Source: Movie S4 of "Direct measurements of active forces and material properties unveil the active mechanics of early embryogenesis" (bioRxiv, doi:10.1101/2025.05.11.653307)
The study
The authors press an adhesive-coated bead, carried on a flexible fibre, onto the epiblast (a flat epithelial sheet) of living quail embryos cultured outside the egg. They move it within the plane of the sheet to measure how the tissue responds to force.

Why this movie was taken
It follows groups of neighbouring cells in the wake of the moving bead during a linear sweep (stage speed 150 µm per hour, up to 2 h), in a control embryo at 38°C and in one at 21°C. Grey is confocal fluorescence from a transgenic reporter outlining cells (membrane GFP or tdTomato-Myosin; which one is not stated here), 10X objective. Coloured dots (green, blue, magenta) are manual cell tracks; the colour code is not explained. In the related figure, triangles mark daughter cells. There is a single panel; the two conditions probably play one after the other, control first, but no label in the two frames seen confirms this. Clock in h:min:s, from 00:00:00 at the first frame to 01:58:00 at the last; it probably restarts between conditions. Scale bar 20 µm.

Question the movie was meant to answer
What do individual cells and their neighbour arrangements do while the tissue is pulled, and does this differ with temperature?

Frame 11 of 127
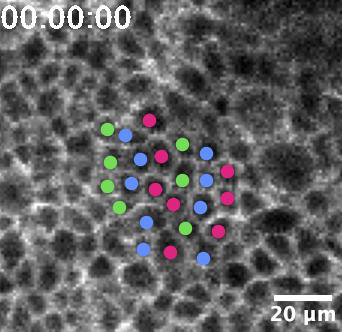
The epiblast is a one-cell-thick epithelium whose cells adhere through cadherin-based junctions, backed on the apical side by a contractile actomyosin cortex. In amniote embryos this sheet stays cohesive yet can flow: junctions shrink and regrow so that cells exchange neighbours, and mitotic rounding loosens a cell's contacts, so neighbours can slip in between its daughters [PMC7511600]. Over short times such a sheet should stretch elastically; over tens of minutes, turnover and rearrangement can dissipate stress. The bead's pull tests which response dominates, and cooling should slow the active, ATP-dependent processes.

At time zero in the control embryo, which a title card has just announced, the cells form a continuous, irregular mosaic, with the reporter marking their borders around darker interiors. Two dozen neighbours are tracked, most roughly 8–10 µm apart and without a strong common elongation, so this patch shows no obvious stretch yet. The track classes repeat in rough bands across the patch, perhaps chosen so that later mixing or shearing of neighbours would show. A few untracked cells beside the patch are much larger, two of them rounded and about 17 µm wide; they are probably rounding for mitosis, though there is no chromatin marker. The bead is not identifiable here, and blurred borders on one side limit reading of junctions there.

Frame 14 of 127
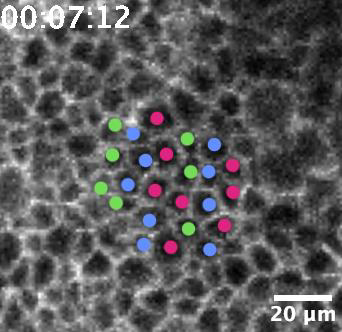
The sheet is deforming while staying cohesive: over seven minutes the tracked cells spread apart along one axis rather than mixing. The patch's middle and lower rows lengthen by about 10% (the widest from roughly 42 to 46 µm), the upper row hardly changes, and the patch's extent across that axis stays nearly constant. Stretch is plausibly passed from cell to cell through their junctions, though the bead's pulling direction cannot be read here.

The strain is uneven. One central pair separates steadily from about 8 to 10 µm, and a pair at the patch edge goes from about 8.5 to 12 µm, mostly in the first step. Elastic elongation, local sliding or early neighbour exchange could each do this; the junctions are too poorly resolved to show a completed exchange.

All 24 tracks persist, with no division among them. The darker of the large rounded cells beside the patch gives way in the last step to two lobes lying side by side, which looks like the start of cytokinesis; a paler one next to it stays round and whole.

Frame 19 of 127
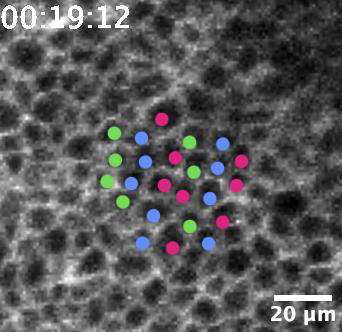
The epiblast patch narrows more than it lengthens over these 12 minutes, during which the stage nominally travels about 30 µm. Across its stretch axis it loses roughly 8%, while along that axis it gains only about 2%. Its widest middle row ends near 44 µm, about where it began, and the lowest row is unchanged. The upper row widens from about 34 to 37 µm, but mostly in the last five minutes, so a lasting stretch is not yet secure.

The clearest sustained change is at the upper edge, where two cells move apart from about 7 to 9.5 µm while that flank shortens across the axis by about 3 µm. Probably these cells change shape or slide as their junctions remodel; borders are too blurred to tell which.

The central pair I described as separating steadily returns to about 7.5 µm, so that was a reversible fluctuation or tracking jitter, not early exchange. All 24 tracks keep broadly the same arrangement, undivided. Beside the patch, the lobed cell becomes two profiles with a bright border between them by 00:09:36, so it has probably divided, and the paler rounded cell seems to do the same at about 00:14:24. Division is therefore already under way around the stretched group.

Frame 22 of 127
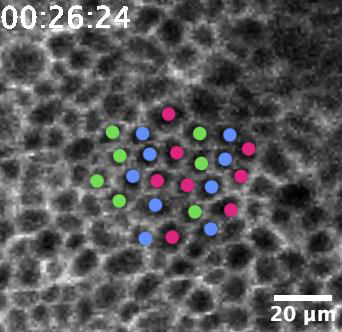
The epiblast patch is now lengthening while narrowing slightly, by small shifts of neighbouring cells rather than by mixing. Over seven minutes the upper row widens from about 37.5 to 40.5 µm, so the gain I called insecure is holding. The patch's span across that axis falls from about 44.5 to 42.5 µm, and the lowest row stays unchanged.

Three central cells that were slightly staggered come almost into line, as if the middle one is being drawn between the other two. One flank cell moves steadily away from its inner neighbour, from about 8 to 12.5 µm, and accounts for most of the middle row's lengthening to 50 µm. Such alignment could precede intercalation, but cells stretching along the axis would look similar, and the blurred junctions show no completed exchange. The central pair is apart again, about 10.5 µm, but still fluctuates.

All 24 tracked cells remain, without visible division, so in this patch deformation is proceeding without it so far.

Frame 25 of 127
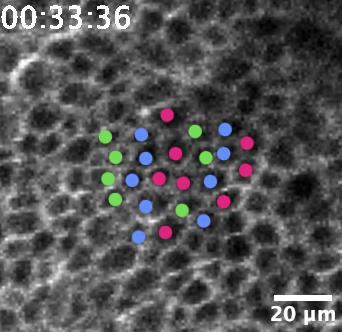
The epiblast patch keeps narrowing as a coherent sheet, and its long axis runs obliquely to the tracked rows. Over these seven minutes, the distance between tracked cells at two opposite corners falls from about 47 to 44.5 µm, while the other diagonal lengthens from about 47 to 49.5 µm. A simple rotation of the patch would not produce both. Since time zero the patch has become almost 30% longer and more than 20% narrower, with hardly any net turning and along much the same axis as at the first steps, so this is one continuing stretch seen on a slant and not a new kind of deformation. Many cells bordering the patch's lower side now look elongated along the lengthening diagonal, so cell shape change probably carries part of the strain, passed along through their junctions.

The flank cell I described as moving steadily away snaps back from about 11 to 8 µm from its inner neighbour in the last step, so that gain was reversible or a tracking jump. Two cells near the opposite flank close from about 8.5 to 6 µm. All 24 tracks persist, with no visible division and no resolvable neighbour exchange.

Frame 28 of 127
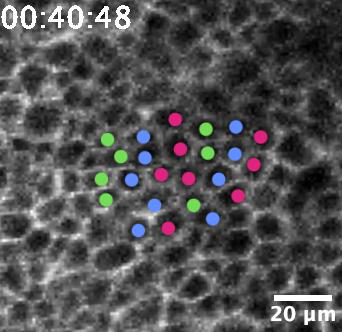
The epiblast patch stretches further along the same oblique axis while narrowing across it, and it is now about 40% longer and 25% narrower than at the start. Over seven minutes, tracked rows lengthen from about 49 to 53 µm and 47.5 to 52.5 µm in steady steps. The cross-axis span falls from about 42 to 38 µm, mostly in the last step. The diagonal closest to the stretch axis gains from 49.5 to 53 µm, whereas the other changes little (44.5 to 45.5 µm).

The strain concentrates at one lower flank, where two tracked neighbours part steadily from about 11 to 17 µm, nearly two cell widths. Probably an untracked cell lies or is wedging between them, which could mean junctions there are being remodelled; the blurred borders cannot show an exchange. In the upper middle, two former neighbours that began about 7 µm apart are now about 12.5 µm apart, while a cell above them and a cell below draw nearer each other.

The pair I described as closing near the opposite flank is back to about 9 µm, so that was reversible. All 24 tracks persist without visible division, and most former neighbours are still close, so the patch still deforms cohesively.

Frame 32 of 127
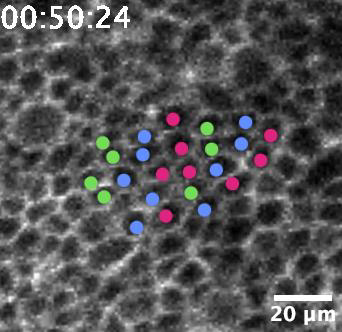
The epiblast patch is extending and narrowing almost in balance, so it is changing shape with little apparent area change, while the tracked cells stay together. Over 9.6 minutes the two long rows grow from about 53 to 58–59 µm, mostly in the first half, and the cross-axis span falls from about 38 to 33 µm. Most of the narrowing is in the patch's lower half, where successive rows close up. The diagonals diverge (53 to 56 µm against 45 to 42 µm) because the stretch axis still runs obliquely to the rows.

The lower-flank pair holds its 17 µm gap, so that separation is lasting, perhaps with an untracked cell between. Elsewhere, two cells part from about 13 to 15.5 µm as reporter signal brightens where four tracked cells meet. Such a vertex could be an exchange in progress, but no new contact is resolved.

Beside the patch, an untracked cell rounds and widens from about 12 to 16 µm, probably entering mitosis. All 24 tracks persist undivided.

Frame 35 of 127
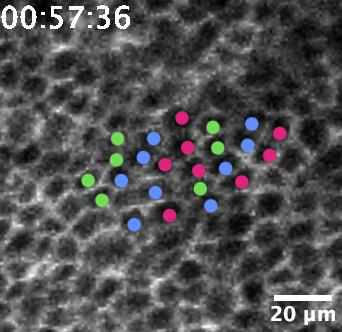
The epiblast patch keeps extending and narrowing along its oblique axis, more slowly than before, and a first neighbour swap now shows in the tracks. The longest diagonal lengthens from about 56 to 59 µm while the other shortens from 42 to 39.5 µm.

In the upper middle, a cell from the row below moves up between two cells that began as neighbours about 7 µm apart. Those two are now nearly 16 µm apart, while the rising cell and the cell above them, which began 21 µm apart with that pair in between, close from about 14 to 10 µm. That pattern is what a four-cell exchange produces, in which the junction between one pair shrinks away and the other pair come into contact along the opposite direction; the junctions themselves are too blurred to watch it happen. Two central cells also part steadily from about 9 to 11.5 µm. The lower-flank gap reaches 18–19 µm and seems to hold a narrow, elongated untracked cell.

The large rounded cell beside the patch gives way by 00:55:12 to two smaller profiles flanking a bright border, which fits cytokinesis about 12 minutes after it became fully round. All 24 tracks persist undivided.

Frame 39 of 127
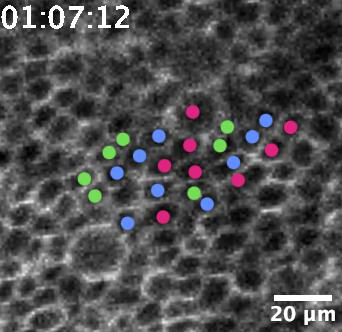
The epiblast patch is still lengthening obliquely, now with clearer signs that cells slip past one another. The longest diagonal grows from about 59.5 to 65.5 µm, mostly in the last two steps, while the other shortens from about 40 to 37 µm. Several upper–lower neighbour pairs tilt the same way, as expected if rows also skew slightly while adhesion holds.

The swap in the upper middle persists: the two parted cells are about 18 µm apart, and the cell that rose between them stays about 10.5 µm from its new upper neighbour, so this is not one of the reversible fluctuations seen earlier. The lower-flank gap widens from about 18.5 to 21.5 µm, and a rounder untracked cell is now distinct within it, favouring insertion between former neighbours, though a cell coming into focus would look similar. One central cell parts from its flankward neighbour, from about 9 to 13.5 µm. The central pair I described as separating steadily narrows and rebounds, so it was fluctuating.

Below the patch, another cell, separate from the one that has just divided at the flank, rounds up to about 18 µm, probably in mitosis. All 24 tracks persist undivided.

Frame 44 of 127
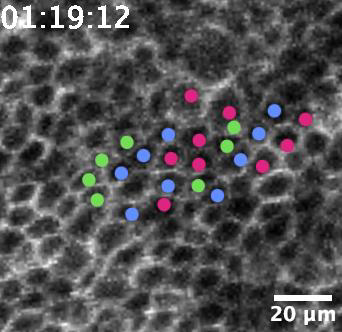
A tracked cell divides, the first in this patch, as the epiblast keeps flowing. The cell at its upper edge rounds to roughly 15 µm, is tracked as two at 01:14:24, and the daughters are 14 µm apart by 01:19:12, mostly in the last step. They part about 45° away from the patch's stretch axis, so the pull has not simply aligned this division. One daughter ends beside a tracked neighbour about 5 µm away, with bright reporter signal between the sisters. Division therefore places a new cell among existing neighbours, which may ease local rearrangement, although one event cannot show that.

The large rounded cell below the patch splits into two profiles by 01:12:00, with bright reporter between them in the next step, so it has divided too, within about 15 minutes of rounding.

The patch's long axis grows from about 73 to 77.5 µm as it narrows by about 13%. About a quarter of the tracked pairs that began as neighbours are now more than 16 µm apart, two cell widths, so exchange is no longer a single event. Two lower tracked cells close from 9.5 to 6.5 µm. The lower-flank gap holds near 21.5 µm, then reaches 25 µm after the split, still occupied by an untracked cell.

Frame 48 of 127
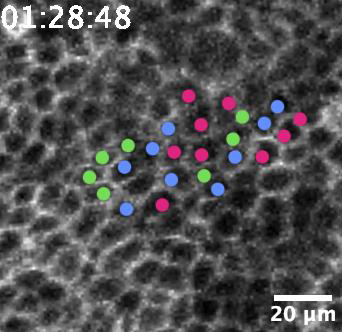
The epiblast patch pauses its extension without giving it back, while local repacking continues around the new daughters. Over 9.6 minutes the long axis holds near 78 µm and then reads 75 µm from 01:26:24, but most of that drop is one cell at the far end stepping back about 3 µm. The group as a whole shortens by only about 2%, close to tracking error, and does not widen as a recoiling elastic sheet should. Probably the local pull on this patch has weakened for a few minutes; nearly all the accumulated extension remains, so it is not simply stored elastic strain.

The clearest rearrangement is below the sister cells, which stay about 14 µm apart. A tracked cell beneath them closes on the nearer-aligned sister from about 15.5 to 10.5 µm, mostly by 01:24:00, while parting from the cell below it, from about 8.5 to 10.5 µm. It now lies about 11–12 µm from both sisters, so it may be moving in between them, as neighbours do after divisions in chick epiblast [PMC7511600], but no new junction is resolved.

The lower pair I described as closing separates again, from 6.5 to about 9 µm, so that was reversible. All 25 tracks remain, with no further division among them.

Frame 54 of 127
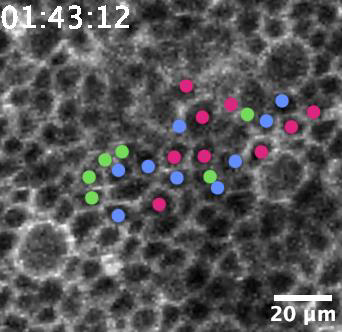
The epiblast patch resumes a slow extension and goes on losing former neighbour contacts, so it is remodelling and not just deforming elastically. The long axis reaches about 80 µm within five minutes, then plateaus, with the patch now about twice its original length and half its original width.

Two tracked cells in the patch's middle part steadily from about 8.5 to 17 µm, one moving with the upper rows and the other joining the row below. That is nearly two cell widths, so their shared junction has probably been lost, though what lies between them is unresolved. At the lower flank, two cells that began about 20 µm apart are now about 6.5 µm apart, close enough to touch, after the cells between them slipped away. The cell beneath the sisters also keeps leaving its lower neighbour (10.5 to 13.5 µm), supporting a lasting shift. The untracked cell in the lower-flank gap elongates along the patch.

Around the patch, three untracked cells round up to about 16–18 µm with paler interiors, probably in mitosis, but none divides yet. One track near the recent division ends in the last step; a dark cell profile remains there, so this need not mean the cell left the sheet.

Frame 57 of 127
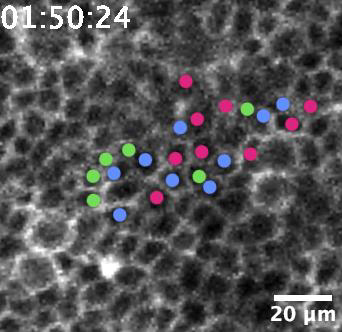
Cell division is now doing part of the local repacking, while the epiblast patch as a whole holds its stretch. All three mitotic cells flagged last time give way to pairs within seven minutes. The one above the upper flank has split into two adjoining profiles by 01:45:36. The one below the patch is replaced by two rounded daughters by 01:48:00, about 14 µm apart by the end. At the other flank, two profiles with bright reporter between them appear in the last step. Each had been round for roughly 12 minutes, so warm cells here pass through mitosis quickly.

The upper profile of the last pair lies where tracked neighbours part: in that step one cell shifts away from two upper-row cells, from about 10 to 14 µm and 14 to 17.5 µm. Probably a daughter is wedging in.

Elsewhere, one cell moves away from one tracked neighbour (6.5 to 8.5 µm) and closes on another (10.5 to 6.5 µm); no new junction is resolved. The cell beneath the sisters falls back from 13.5 to about 11.5 µm from its lower neighbour, weakening my "lasting shift". All 24 remaining tracks persist undivided, but about 16 of the 40 surviving pairs that began as neighbours are now more than two cell widths apart.

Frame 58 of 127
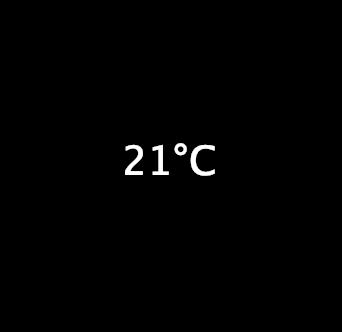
No tissue is seen in this interval: the control sequence ends at 01:50:24 and a 21°C label introduces the cooled embryo. In the control, the tracked group became about twice as long and half as wide, at nearly constant area. One tracked cell divided, untracked neighbours divided around it, and about 16 of 40 surviving neighbour pairs ended more than two cell widths apart, while 10 pairs that began more than 16 µm apart ended close together. The warm sheet therefore yields by a mixture of cell stretching, division and real neighbour exchange, although no shrinking junction was resolved.

Cooling should slow myosin motors, junction turnover and the cell cycle. If the warm tissue's flow depends on them, the cooled cells should keep their neighbours and divide rarely, with strain carried by cell shape or by the patch moving as a block. Similar rearrangement at 21°C would instead favour passive yielding under the bead's pull. This is a prediction, and one embryo per condition limits the comparison.

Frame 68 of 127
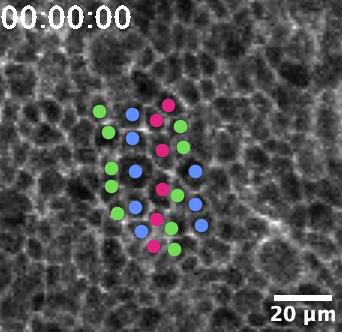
The cooled epiblast enters the comparison as an intact sheet, with the clock reset to zero, so this is a baseline and not yet a response to the pull. The reporter outlines a continuous mosaic of compact, mostly unstretched cells, much like the warm sheet at its start; at this resolution, 21°C has not visibly broken cell–cell adhesion.

Again 24 cells are tracked, with most neighbours about 6–12 µm apart. The group is already longer (about 50 µm) than wide (about 35 µm), but the cells themselves share no strong elongation, so this probably reflects which cells were chosen. Later strain must be judged from this shape.

Two untracked cells beside the group are large and rounded, about 14–15 µm wide with paler interiors, as in the warm cells that went on to divide. They are probably mitotic, and make a useful test: if cold slows mitosis, they should stay round far longer than their warm counterparts did.

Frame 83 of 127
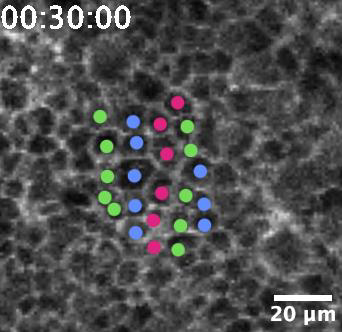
The cooled epiblast yields to the pull slowly and cohesively. Over 30 minutes the tracked group becomes about 15% longer along its stretch axis and 5% narrower across it. Individual rows widen by roughly 2–5 µm from about 26–30 µm, mostly in the first 20 minutes or so, while the long dimension of the group, which lies across the stretch, stays near 50 µm. After the same time the warm sheet had stretched by about 25% and narrowed by about 17%, so the cold one already deforms less, although the local pull need not be equal.

Cell shape probably carries part of the strain: one large central cell becomes more rectangular along the stretch, and two pairs below it part (5.5 to about 8 µm; 6 to 9.5 µm). At one flank, two neighbours close progressively from about 9.5 to 5 µm as upper flank cells shift toward them, suggesting local compression or sliding. No neighbour exchange is resolved, and all 24 tracks persist undivided.

The two large rounded cells still show no daughters. Warm counterparts gave way to pairs within about 15 minutes of rounding, so, if these are mitotic, cooling is probably slowing or stalling their division.

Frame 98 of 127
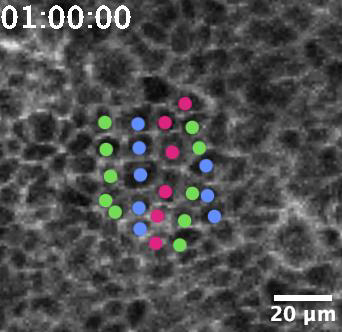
The cooled epiblast is stretching and narrowing slowly by the cells' changing shape in place, without mixing. A lower row widens steadily from about 31 to 34 µm and an upper one from 29 to 32 µm, the latter only after about 00:46:00, while the top row stays near 30 µm. The group's longest diagonal falls from about 53 to 50 µm, mostly by 00:46:00. Many surrounding cells now look flattened along the stretch, and one lower pair closes across it from about 9 to 7 µm, as expected if adhesion passes strain between cells.

By one hour the warm patch had lengthened by roughly 60% along its stretch axis; this one has lengthened by a little over 20%. A temperature difference is clear in these two patches, although distance from the bead could also contribute. All 24 tracks keep their order, undivided.

The two large rounded cells are still whole after an hour, at least four times as long as the warm cells stayed round before dividing, strengthening the case for slowed or stalled mitosis, if they are mitotic.

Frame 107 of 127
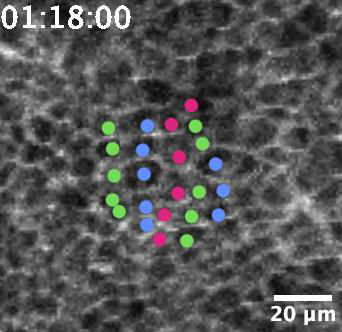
The cooled epiblast keeps narrowing while its stretch becomes uneven, and neighbour order is still preserved. Over 18 minutes the group's length falls by about 2 µm along both diagonals, while only the middle rows widen (roughly 33 to 35 and 35 to 38 µm); the upper and lower rows barely change. Borders running along the stretch look straighter and more continuous, so cells are probably flattening while their junctions hold, with tension passing along these borders.

Two shifts persist. At one upper flank, two neighbours close across the stretch from about 9.5 to 7 µm by 01:10:00. Lower down, one pair parts from about 5 to 8.5 µm as the inner cell closes on its other neighbour (9 to 7 µm), suggesting local sliding or unequal cell stretching; no exchange is resolved. All 24 tracks persist undivided.

The two large rounded cells are still single at 01:10:00, then lose their sharp outlines as focus worsens. Remaining whole for at least 70 minutes, against about 12 in the warm embryo, still fits slowed or stalled mitosis, but their later fate cannot be read.

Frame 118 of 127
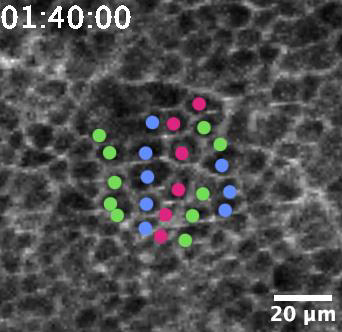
The cooled epiblast's stretch now spreads into upper rows that had barely responded, without mixing. Over 22 minutes the upper two rows widen from about 30 to 36 µm and 31 to 38 µm, mostly by 01:36:00, while the middle rows gain only 2–3 µm and the lowest none. Narrowing has largely stalled, so cells here may be spreading in area and not just elongating.

One upper-flank cell parts from its inner neighbour, from about 9 to 13.5 µm, mostly by 01:30:00, whereas a lower-flank pair closes across the stretch from about 8.5 to 6.5 µm. Probably shape change and slight sliding share the strain; no exchange is resolved. A top-row cell jumps 5 µm in the last step beside a growing dark area, where borders are unreadable, so I would not call this intercalation.

All 24 tracks persist undivided. By this time the warm group had nearly doubled its length and halved its width, against about 40% longer and under 20% narrower here, so the cold patch has deformed much less. Surrounding cells look compact in the clearer focus, weakening my widespread flattening.

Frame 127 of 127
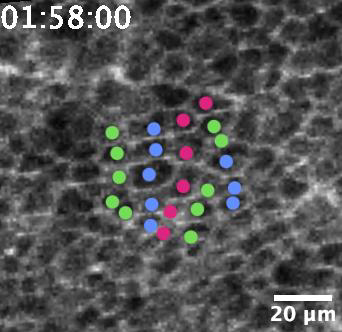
The cooled epiblast ends the sweep with its stretch holding but no longer growing, and with its neighbour order intact. Over 18 minutes the middle and lower rows stay within about 1 µm of their widths (37–42 µm), while the second row slips early from about 38 to 36 µm. Narrowing resumes slightly, by about 5% over the group, and an upper-flank pair closes from 8 to 5.5 µm. That weakens my suggestion that upper cells were spreading in area. The top-row cell that jumped settles back, about 7 µm from the cell below it and 10.5 µm from its top-row neighbour, so its earlier approach was not intercalation.

Long, straight borders run along the stretch between elongated cells, so shape change probably carries most of the strain.

All 24 tracks persist undivided. Only two of 51 neighbour pairs are more than 16 µm apart, and no distant pair has come together, whereas the warm group stretched further, divided and exchanged many neighbours. This fits temperature-dependent remodelling. But when the warm patch had stretched only this far, about 40%, it too had parted just two pairs, so part of the difference may follow from how far each was stretched.

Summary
The epiblast is an adhesive one-cell-thick sheet that passes the bead's pull from cell to cell, then yields by changing cell shape, dividing and exchanging neighbours. In the 38°C control, the tracked group lengthened and narrowed along one oblique axis from the first minutes, though single pairs fluctuated: about 25% longer by 00:26, 40% by 00:41, and by 01:50 about twice as long and half as wide, at nearly constant area. A four-cell neighbour swap shows in the tracks by about 01:00, and many pairs had separated by 01:19. By the end about 16 of 40 surviving neighbour pairs were more than 16 µm apart, and 10 once-distant pairs had come close. One tracked cell divided at 01:14–01:19. Rounded untracked cells beside the group divided at about 00:55, 01:12 and 01:46–01:50, and probably also at about 00:10, mostly within 15 minutes of rounding.

At 21°C the sheet stayed intact. By 01:58:00 the group was about 40% longer and 20% narrower, and all 24 cells remained undivided in nearly the same order, many elongated along the stretch. Two large rounded cells stayed whole for at least 70 minutes.

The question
Largely answered for these two patches. Warm cells stretch strongly, divide and exchange neighbours (frames 28–57, especially 35–44 and 54–57). Cooled cells stretch less, mainly by elongating, and keep their neighbours: two of 51 pairs parted and none came together (frames 68–127). This fits a sheet whose flow depends on temperature-sensitive activity, such as myosin contraction, junction turnover and division, but the movie cannot separate these. Shrinking junctions were not resolved, so exchange rests on the tracks. There is one embryo per temperature, and the bead's distance is unknown. In a companion movie the bead also travelled only about two-thirds as far in two hours at 21°C as in the control, so cold cells may have been pulled less.

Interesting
1. After the tracked warm cell divided, its daughters stayed 14–16 µm apart, and the cell below moved up to about 11–12 µm from both (frames 44–48). In chick epiblast, neighbours are reported to slip between daughters [PMC7511600]. The daughters parted 35–45° off the stretch axis, so this division was not clearly oriented by the pull. Confidence is moderate for the movement, low for intercalation. Test: image junctions around many divisions during the pull, with and without blocking division.

2. Neighbour exchange in the warm patch came mostly after about 50–60% stretch. At 40% it had parted only two pairs, like the cold patch at its end. Rearrangement may need a strain threshold or time, as well as warmth. Confidence is moderate for the counts, low for a threshold. Test: pull cold tissue until it doubles in length, and hold warm tissue at 40%, then count exchanges.

3. Cooled cells developed long, straight borders running along the stretch (frames 107 and 127), and some also appear below the warm patch (frames 35–39). Chick epiblast elsewhere forms myosin cables spanning 2–8 cells [PMC7511600], but these borders may just reflect passive flattening. Confidence is moderate for the alignment, low for cables. Test: image myosin at higher magnification and cut borders by laser, comparing recoil along and across the stretch at both temperatures.

